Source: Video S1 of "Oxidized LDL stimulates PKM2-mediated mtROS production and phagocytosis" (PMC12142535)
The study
The authors ask whether and how oxidized LDL (oxLDL), a modified lipoprotein found in atherosclerotic arteries, affects mitochondrial reactive oxygen species and particle uptake in mouse and human macrophages.

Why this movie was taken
It is the control of a pair of movies. Wild-type mouse peritoneal macrophages, not treated with oxLDL, are filmed with apoptotic cell bodies in full culture medium; the companion movie uses oxLDL-pretreated macrophages. Imaging is label-free (NanoLive CX-A live-cell system), so the single greyscale panel carries no fluorescent marker. Red arrows point to macrophages and yellow arrows to apoptotic cell bodies; the arrows were added by the authors. Images were stated to be taken every 15 s for 45 min and compiled into a 24 s video. The file has about 120 distinct frames, fewer than that interval would give, so the time per distinct frame is uncertain. No clock or scale bar is visible in the frames supplied.

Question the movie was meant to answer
How do untreated macrophages look and behave in the presence of apoptotic cell bodies?

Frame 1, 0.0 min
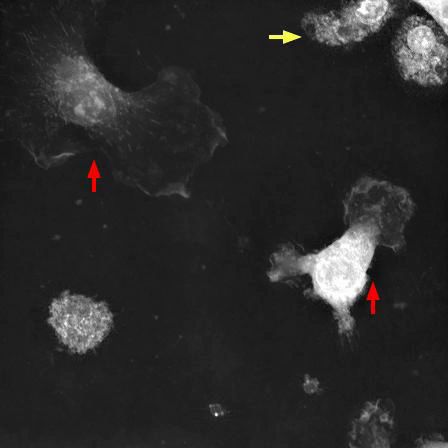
Macrophages of the peritoneum clear dying cells by efferocytosis. From other work, receptors such as MerTK, and Tim4 on resident peritoneal cells, recognise phosphatidylserine on the dying cell, MerTK through bridging proteins, and Rac-driven actin then pushes membrane around the target to form a phagosome that fuses with lysosomes. Whether these cells are resident or elicited is not stated, so their receptor set is uncertain. This control asks how macrophages without oxLDL move and handle apoptotic bodies, as a baseline for pretreated cells. Contrast comes from refractive index, so dense, thick cell regions stand out and thin sheets look faint.

At the start, the two marked macrophages are adherent and polarised, but neither is touching the marked apoptotic material. One has flattened into a broad lamella with dense ridges at its margin, probably actin-rich ruffles; its nucleus shows dense nucleoli, and fine threads around it may be mitochondria or cytoskeletal bundles. The other keeps a thick, dense body and extends three processes: a ruffled fan, a shorter ruffled lobe and a narrow process ending in fine fibres, probably retraction fibres or filopodia. The marked apoptotic target is coarsely granular. An unmarked round, granular body near the spread macrophage may be another dying cell or a poorly spread one. No phagocytic cup is evident, and a single frame cannot show whether these protrusions are advancing or retracting.

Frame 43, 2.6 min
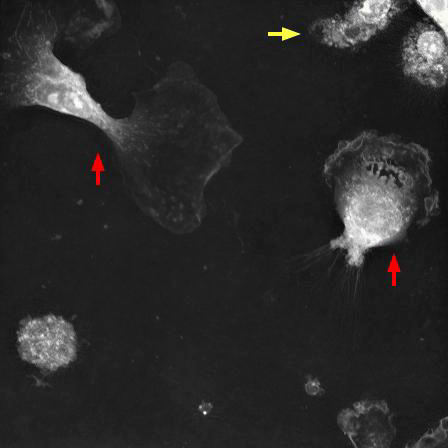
The compact macrophage has settled the competition between its protrusions and is now crawling, with one front and one rear. Its ruffled fan widened and advanced while the side lobe shrank to a stub and the nucleus and thick body followed forward. The fine fibres lengthened behind the withdrawing rear, so they are retraction fibres at remaining adhesions. Probably Rac and Arp2/3-driven actin pushes the front while RhoA-myosin contraction pulls in the rear. Folds and dark gaps behind the leading edge narrowed to a band as the body moved up; they may be dorsal ruffles or macropinocytic cups, but no closed vesicle is evident.

The spread macrophage withdrew its lateral lamella early, and its cell body narrowed and thickened under apparent tension while its broad front lamella kept extending.

The unmarked granular body shifted mostly in one early step, suggesting a loosely attached cell being displaced rather than crawling. The compact cell's front now lies nearer the marked apoptotic material, but without contact, chemotaxis remains unproven.

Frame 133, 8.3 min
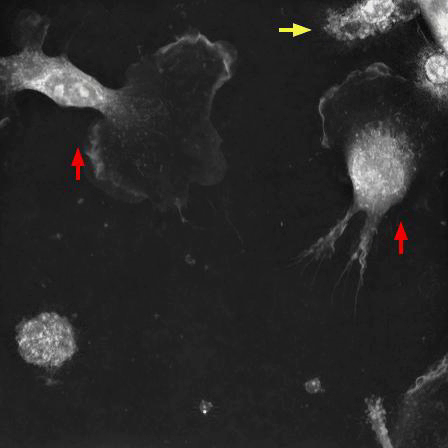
The compact macrophage is drinking fluid as it crawls, and this now favours macropinocytic cups for the earlier gaps behind its front; other macrophages take up fluid this way constitutively (PMC4823870). By 3.8 min the gaps have given way to about four small, round, sharply bounded vacuoles, of which two larger ones persist at 4.5 min; their low refractive index fits watery content, not dense lipid droplets or swallowed cell debris. A second patch of gaps opens near the leading edge by 4.9 min and is gone by 6.0 min. The vacuoles lie ever closer to the nucleus, then drop from view one by one, probably shrinking as sodium, chloride and water leave, as in other macrophages (PMC9203271), though dense cytoplasm could hide them.

Its lamella spreads thin and smoother ahead and nears the granular cells, partly because the rounded one of these moves toward it from about 4.5 min. The rear stretches into two tails whose tips remain anchored: adhesion release lags behind advance.

The spread macrophage explores without net travel: the middle of its front draws back as ruffled lobes grow elsewhere along its margin. The marked apoptotic material shows no clear engulfment.

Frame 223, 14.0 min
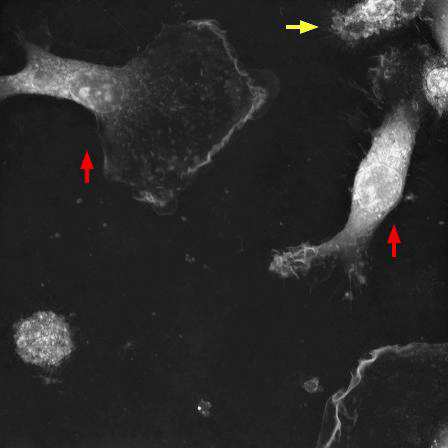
The compact macrophage is losing its single-front polarity. Its lamella reached the unmarked granular cell by about 9 min, then withdrew on its free side, leaving a narrow arm beside that cell and fine retraction fibres along the vacated flank. From 11 min both tail tips thickened into ruffles; by 14 min one carries a ruffled pad while the other has shrunk. The nucleus has stopped advancing and slipped slightly back as the body stretched into a spindle, as expected if opposed ends pull against each other. Rac activity has probably revived at the former rear; contact repulsion or spontaneous repolarisation could explain it. No cup closes around the neighbour.

The spread macrophage has moved the other way, merging competing lobes into one broad fan with a nearly continuous ruffled edge. Its nucleus follows, so exploration now yields net travel.

Another macrophage spreads a ruffled lamella into view. The marked apoptotic material remains granular and is not visibly engulfed.

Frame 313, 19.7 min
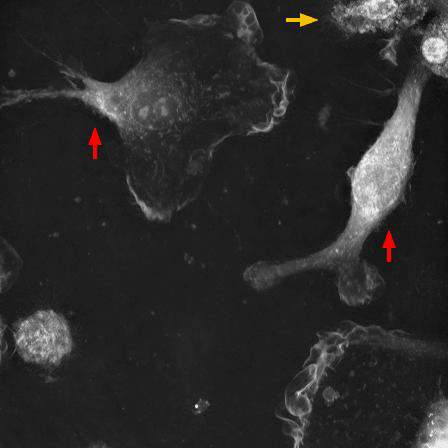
The compact macrophage is held in a tug-of-war. Its nucleus makes almost no net progress while its former front, despite brief ruffling near 15 and 19 min, collapses into a narrow arm still reaching the granular neighbour. That neighbour moves steadily away from about 15 min and the arm lengthens after it, suggesting adhesion between them, though overlap alone is possible. At the former rear, the shrunken tail regrows into a ruffled lobe as its rival elongates and loses ruffles, probably competing for a limited supply of active Rac and actin.

The spread macrophage now travels mainly by pulling in its rear: its thick trunk thins to tails and retraction fibres and its nucleus moves into the flattened lamella, while the front gains little and splits into lobes. Looped ruffles there may be macropinocytic cups.

The third macrophage's lamella reaches a small unmarked body near 16 min. That body had not moved since the start, but as the margin sweeps over it, it is pulled inward by about its own width within a minute, then almost stops behind the folded margin. The cell has therefore probably bound it and drawn it with retrograde flow or into a small phagosome; which of these is unresolved. The marked apoptotic material shows no clear uptake.

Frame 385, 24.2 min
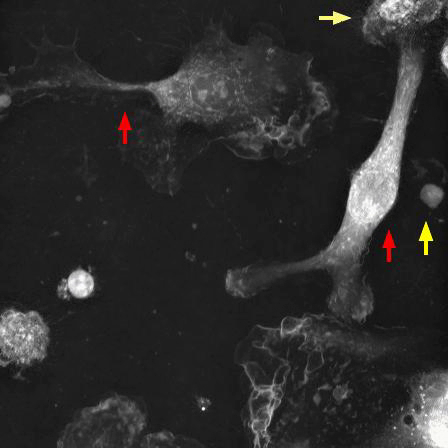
The compact macrophage's tug-of-war has become a seesaw: one rear tail broadens into a ruffled pad while the other withers near 22 min, then the second regrows as the first narrows. This supports competition for active Rac and actin. Its nucleus edges toward these tails, and its long arm did not keep following the departing neighbour, so adhesion between them, if any, was weak. The arm's tip now lies against the marked apoptotic material, without visible uptake.

The spread macrophage keeps travelling: side lobes withdraw, ruffles concentrate at one front, the nucleus advances, and the trunk draws out into a thin tether, implying contraction against rear adhesions. A faint lobe reopening beside the tether by 24.2 min warns that this polarity is not locked.

Another macrophage's ruffled lamella enters from beyond the field near 20 min and overlaps the far side of the round granular body by about 22 min. A dense body with granular debris appears abruptly at 21.6 min, probably settling from the medium, and glides toward that contact without protrusions, probably carried by flow. A second, newly marked apoptotic body comes to lie beside the compact cell, which shows no turn toward it.

The third macrophage spreads a folded lamella; the small body stays well behind its margin, its uptake still unresolved.

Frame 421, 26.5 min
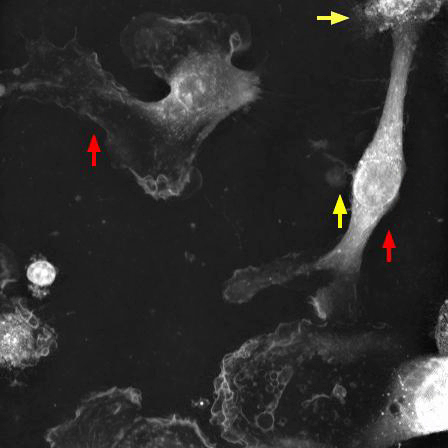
The spread macrophage abruptly reverses polarity. A thin lobe beside the old tether broadens steadily from 24.2 min while the ruffled front still holds; only at about 25.7 min does that front condense into a dense knob and pull back to a blunt edge trailing retraction fibres. A second lamella unfurls from 25.7 min, and the nucleus moves back as the tether widens into a sheet. The new lobe precedes the collapse, so competition for Rac and actin may have starved the front before RhoA-myosin contraction probably withdrew it.

The second apoptotic body reaches the compact macrophage's flank at 26.1 min, and by 26.5 min a fainter body with a similar trailing strand lies on the opposite side. It probably drifted over the cell above focus; no cup forms, so brief proximity did not lead to capture. The compact cell remains stretched between its arm and tails.

The macrophage arriving from beyond the field pushes ruffles around the granular body to its near side by 25.7 min, and the gliding dense body slows to a halt just off them. The granular body had shown no lamella of its own.

The third macrophage's folded margin rounds up, and sharply outlined round vacuoles appear behind it, consistent with ruffles closing into macropinosomes. Its small body's uptake remains unresolved.

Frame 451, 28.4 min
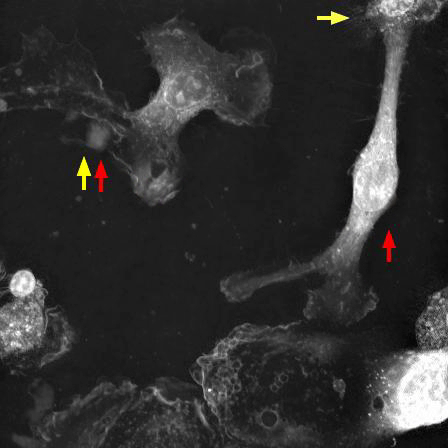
The second apoptotic body passes two macrophages without being captured. It leaves the compact cell's flank, crosses the gap within about a minute, overlies the spread macrophage's lower lobe at 27.7–28.0 min and lies on that lobe's far side by 28.4 min. This speed and its blurred outline fit drift in the medium above the cells, where receptors probably get little firm contact.

The spread macrophage is still repolarising: its lower sheet narrows, while a fan bursts from the edge that had just collapsed, so inhibition there was brief. A ring-shaped ruffle on the lower lobe, then a dark gap, suggest a macropinocytic cup; gaps there precede the body's arrival, so it need not have triggered them.

The third macrophage's ruffles sweep over a tiny dense particle, leaving it behind the margin among vacuoles, possibly internalised. The compact cell broadens one tail as the other thins.

The arriving macrophage's lamella now fringes the granular body on several sides, its ruffles opening and folding around it. At 28.4 min the dense body, parked nearby for over two minutes, jumps against the granular body within this ruffled zone. The macrophage has probably reached and pulled it, but no cup is resolved, and whether the granular body is a dying cell or a rounded live one remains open.

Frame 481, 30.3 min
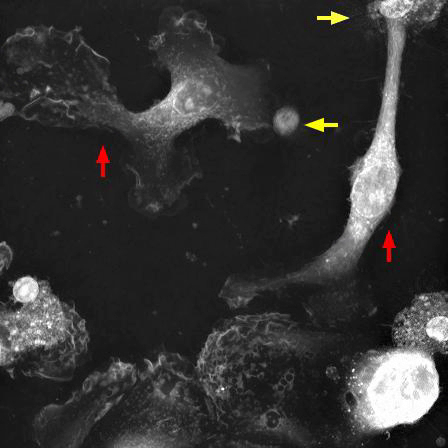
The spread macrophage again passes up a nearby target. The second apoptotic body drifts across its far lamella and leaves the field by about 29.6 min, uncaptured. A rounder, sharper body then appears beside the recently reopened fan at 30.3 min, probably a different one arriving from the medium; one frame cannot show attachment.

The macrophage is still unpolarised. Its far lamella fills with ruffles while the lower lobe shrinks to a blunt tip by 29.6 min, then respreads thinly. The fan loses most of its edge ruffles before the new body appears, so that loss is not a response to it. The earlier cup-like gap vanishes without leaving a clear vacuole.

The compact macrophage's seesaw tips again: its broad pad thins as thick cytoplasm and the nucleus shift toward the other tail.

The third macrophage now travels as a whole: its thick, nucleated body follows a heavily folded lamella. Its largest vacuole keeps its size, with only a dense speck at its wall or inside by 30.3 min, so this macropinosome is not yet shrinking; smaller ones line up beside it.

The macrophage carrying the granular and dense bodies begins to move further into the field, both bodies staying in its ruffled zone.

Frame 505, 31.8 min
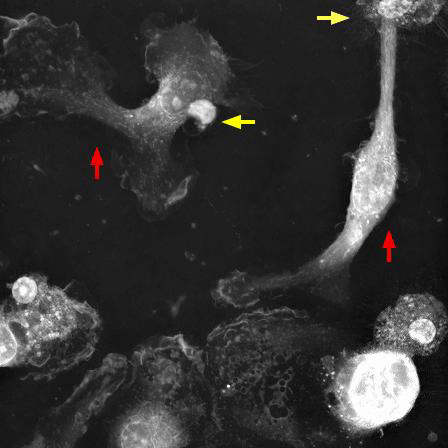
The spread macrophage now makes the first durable contact with a marked apoptotic body in this movie. The body that arrived at 30.3 min overlies the fan's edge by 30.8 min, sharp and dense as if settled onto the membrane, and then stays. Unlike the drifting body, it moves inward ever more slowly as the surrounding lamella withdraws, ending beside the nucleus. Phosphatidylserine receptors probably hold it while retrograde actin flow or contraction draws it in. By 31.8 min it is crescent-shaped around a dark notch, with a faint rim nearby: perhaps a forming cup, perhaps a deformed body or bleb. Binding looks likely, internalisation unproven.

The fan's retraction leaves fine fibres, and a petal-like ruffle away from the body comes and goes around 31.0 min. The lower lobe narrows, then respreads with a folded edge.

The macrophage bearing the granular body reveals itself: a thick body with its own large nucleus enters behind that body from about 30.6 min and follows it inward. The granular body is therefore carried at this cell's front, bound or engulfed; it is probably a dying cell.

The compact macrophage nearly loses its broad pad while the other tail curls into ruffles. The large vacuole in the folded macrophage widens and becomes lobed, suggesting fusion with neighbours.

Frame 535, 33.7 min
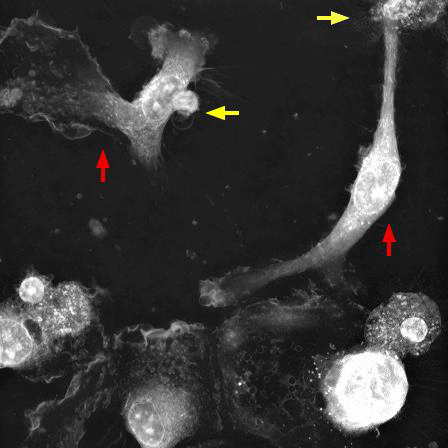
The spread macrophage is regaining polarity while carrying the apoptotic body. Its far lamella broadens toward the cell body and ruffles along its flank, while the lower lobe loses its ruffles after 32.4 min and shrinks to a stub with retraction fibres by 33.7 min. The fan narrows to a column with a ruffled cap. Probably Rac activity now favours the far lamella and myosin contraction withdraws its rivals.

The apoptotic body stays beside the nucleus as the membrane around it rearranges, which strengthens the case for firm attachment. Its crescent fills out to a rounder shape by 33.3 min, but the faint rim persists on its outer side without closing over it, so a bleb of the dying cell now seems likelier than a cup. A ruffled side arm extends past the body around 32.4–32.7 min and withdraws without wrapping it; uptake remains unproven.

The compact macrophage's seesaw has tipped strongly: one tail thickens and lengthens behind a ruffled tip while its rival dwindles to a stub. The folded macrophage loses its folds along the border it shares with a large flat neighbour, which still ruffles at its free edge. Such local quieting suggests contact inhibition, known in other macrophage-like cells (PMC4398973). Its large vacuole widens, then its outline turns faint and irregular.

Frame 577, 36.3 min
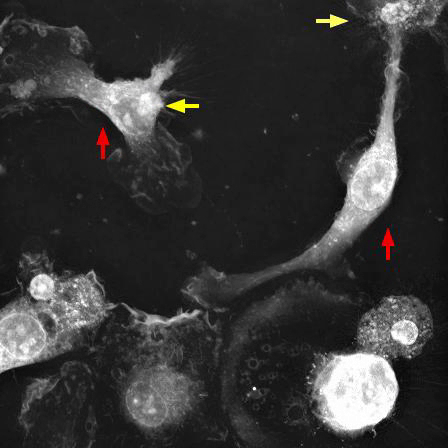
The spread macrophage now appears to be taking in the apoptotic body, the strongest evidence for efferocytosis so far. The body protrudes from its flank until 34.5 min, then sinks steadily into the cell's outline toward the nucleus. The faint rim remains outside through 35.4 min, but at 35.9 min a thin membrane sheet fringes the body's outer side, and by 36.3 min both rim and sheet are gone and the body's border blurs into thick cytoplasm. Probably actin-driven membrane closed around it while contraction pulled it inward; a body pressed onto the cell's upper surface could look similar, so a sealed phagosome remains unproven.

Meanwhile the column collapses to a spike with retraction fibres, and the lower stub respreads from about 35.0 min into a broad ruffled lamella. That stub had not lost the competition for good, and uptake evidently does not stop protrusion.

The compact macrophage grows a thin ruffle beside its nucleus from 35.0 min, and ruffles appear along its arm, so protrusion is no longer confined to its ends.

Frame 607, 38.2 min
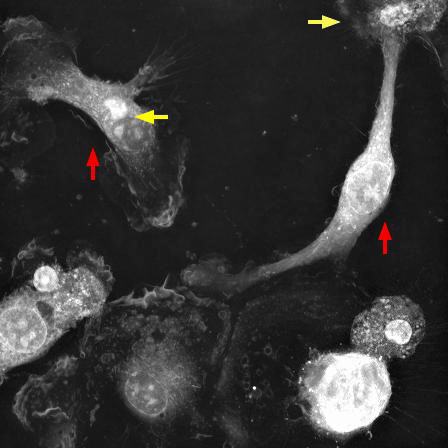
The spread macrophage now carries the apoptotic body as internal cargo, which strengthens the case for completed efferocytosis. The body stays at the flank until 37.2 min, then moves inward past the nucleus between 37.2 and 37.9 min. By 38.2 min it is compact and sharply bordered, surrounded by cytoplasm on the trunk side of the nucleus, and the flank where it bulged has closed smoothly. Probably a phagosome is being drawn toward the cell centre, by dynein on microtubules or by cortical flow. Sealing and acidification remain unseen, and a body riding on the upper surface is not fully excluded.

The nucleus shifts toward the lower lobe, helping the two change places. That lobe lengthens in cycles, a thin sheet spreading ahead of folded ruffles around 37.6–37.9 min before its edge folds again, while the opposing spike collapses into retraction fibres. Protrusion and travel thus continue with the cargo aboard.

The compact macrophage loses its ruffle beside the nucleus, so that was brief exploration; its arm still reaches the first apoptotic material without visible uptake.

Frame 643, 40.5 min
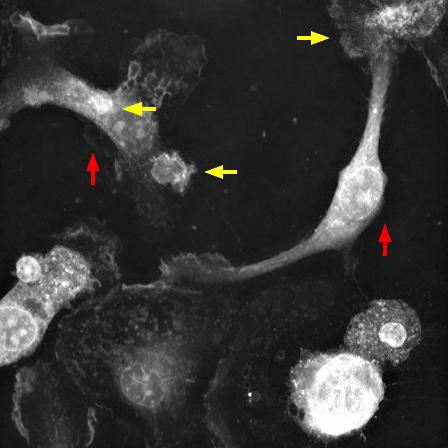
The spread macrophage, with one apoptotic body already aboard, stops a second. This newcomer appears at the compact macrophage's outer flank at 38.9 min, lies on its other side by 39.3 min and crosses the gap fast, in the same direction as the earlier drifting body. It reaches the spread cell beside the nucleus at 40.1 min, then nearly halts and sharpens by 40.5 min, as expected if it settles and phosphatidylserine receptors tether it. The cell thus seems not to be saturated by its first meal, though no cup is visible and two frames cannot prove durable binding.

The cargo stays beside the nucleus; its outline becomes less round, but its density is nearly unchanged, so no breakdown is detectable yet.

Protrusion flips again: the lower lobe fades to a thin remnant, while the collapsed spike reopens into a fan from 39.3 min, before the body touches. Honeycomb folds at the fan's base may be macropinocytic cups.

The compact macrophage regrows ruffles on its tail, and from 38.6 min a folded sheet spreads beside the first apoptotic material. It looks continuous with the flared tip of this cell's arm, so the arm is probably protruding again where it touches that material, still without visible wrapping.

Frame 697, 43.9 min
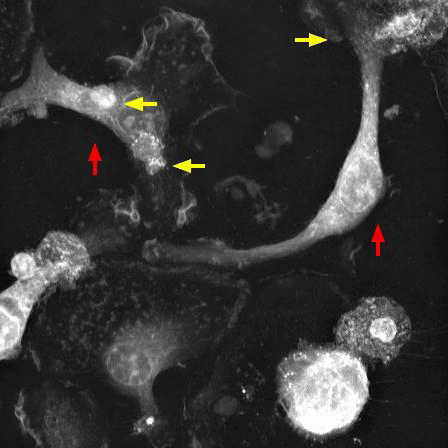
The spread macrophage is holding the second apoptotic body and drawing it in, so receptors and actin remain available after its first meal. By 41.0 min its lower lobe has respread thinly beyond the settled body. The body then moves inward more slowly, until by 43.9 min its inner border merges with cytoplasm beside the nucleus while a granular tip still protrudes. Binding now looks durable, probably through phosphatidylserine receptors, but no closed cup is visible and engulfment looks incomplete.

The first cargo looks rounder from 42.7 min without a clear change in density, so reshaping or turning is more likely than breakdown.

The opposing fan enlarges with a ruffled edge as the far lamella withdraws. The lower lobe and the lamella of the macrophage bearing the granular body extend toward each other, nearly meet around 42.7–43.3 min, then fold back into condensed ruffles, possibly contact inhibition.

The compact macrophage's arm thickens and its end flares against the first apoptotic material, without visible uptake. The large flat macrophage pulls in its rear after 42.7 min, leaving a stalk, past whose tip a dense particle is moving at 43.9 min. Fresh blurred bodies appear in the gap, uncaptured.

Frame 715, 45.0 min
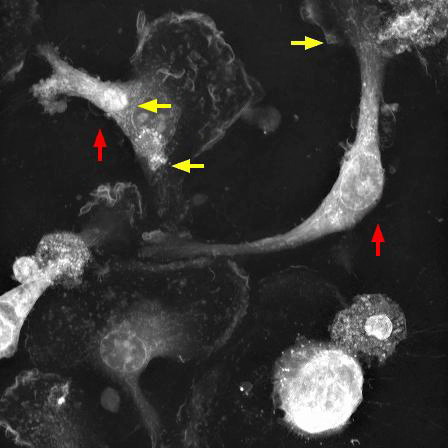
The spread macrophage directs its protrusion into one fan while carrying two apoptotic bodies. The fan spreads as a thin sheet through 44.6 min, then dorsal ruffles crowd its upper surface by 45.0 min as the far lamella condenses into a ruffled stump and the lower lobe thins. The nucleus and first cargo shift together toward the fan, strengthening the case for internal carriage. The second body stays beside the nucleus with its granular tip still exposed, so binding is durable but engulfment remains incomplete. The fan's edge meets a blurred body; one frame cannot show capture.

The macrophage bearing the granular body stretches its trunk thin between that body and its nucleus. Ruffles on its lamella form a ring at 44.2 min that fades by 45.0 min, perhaps a macropinocytic cup, while its front advances beside the withdrawing lobe.

The dense particle drifts past the large flat macrophage's stalk and over a neighbour's ruffled lamella, far faster than the inward pull on the small body under the third macrophage, so flow of the medium is likelier than membrane transport; it slows there by 45.0 min.

The compact macrophage holds position with its arm flared wide against the first apoptotic material and another small body resting at the arm's flank, still without visible uptake of either.

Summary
Untreated peritoneal macrophages combine continual shape change, fluid drinking and selective uptake of dying cells. Actin probably drives lamellae and ruffles outward while myosin retracts rivals. From other work, phosphatidylserine receptors would tether targets.

The compact macrophage crawled with one front until about 9 min, forming vacuoles by 3.8 min that suit macropinocytosis. It then stretched into a spindle, its rear tails alternately growing and shrinking with little net travel. The spread macrophage explored, travelled, then reversed polarity near 25 min, a new lobe growing before the old front collapsed.

One body drifted across both cells uncaptured (26.1–29.6 min). Another arrived at the spread cell at 30.3 min, stayed from 30.8 min, sank into its outline by 36.3 min and lay beside the nucleus, apparently inside, by 38.2 min. A second settled there from 40.1 min and was partly drawn in by 45.0 min. An unmarked macrophage arrived from about 20 min, spread ruffles round a granular body and, from about 30 min, carried it and a dense body along. The compact cell showed no visible uptake. Times are approximate because frame spacing is uncertain.

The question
Untreated macrophages are ruffled, motile cells that repeatedly change polarity, and at least one binds and probably engulfs apoptotic bodies while continuing to protrude. Frames from 30.3 to 38.2 min show arrival, retention and apparent uptake; those from 40.1 to 45.0 min show a second, incomplete event. The arriving macrophage gives a third example of capture, though the identity of its cargo is inferred. Behaviour is uneven: the compact cell lay against marked material from about 24 min and later flared its arm there, without visible uptake.

The movie answers the question clearly for appearance and motility, but only partly for uptake. It shows few cells and no label for membrane sealing or acidification, so a body on the upper surface is not excluded. It cannot by itself show any effect of oxLDL.

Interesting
First, capture may depend on settling. Drifting bodies that crossed the cells escaped, whereas two marked bodies that slowed and sharpened stayed. Firm contact, rather than encounter, may limit uptake, though the bodies could differ in exposed phosphatidylserine. Confidence is moderate. Annexin V labelling, controlled flow and receptor blockade could separate these.

Second, the first body moved inward as the surrounding fan withdrew, with no obvious deep cup. Retraction or retrograde flow may help ingest targets bound to lamellae. Complement-receptor uptake can proceed by sinking (PMC8191298, PMC7948798), but nothing here identifies the receptor. Confidence is low to moderate, from one event. Imaging F-actin and a membrane marker with pH-sensitive targets, with and without myosin inhibition or complement-receptor blockade, would test it.

Third, the compact cell's tails alternated repeatedly between about 14 and 34 min, suggesting competition for limited active Rac or actin. The alternation is well supported; the mechanism is a guess, since tension or adhesion turnover could also cause it. A Rac biosensor and local photoactivation of Rac in one tail should reveal whether the other shrinks.

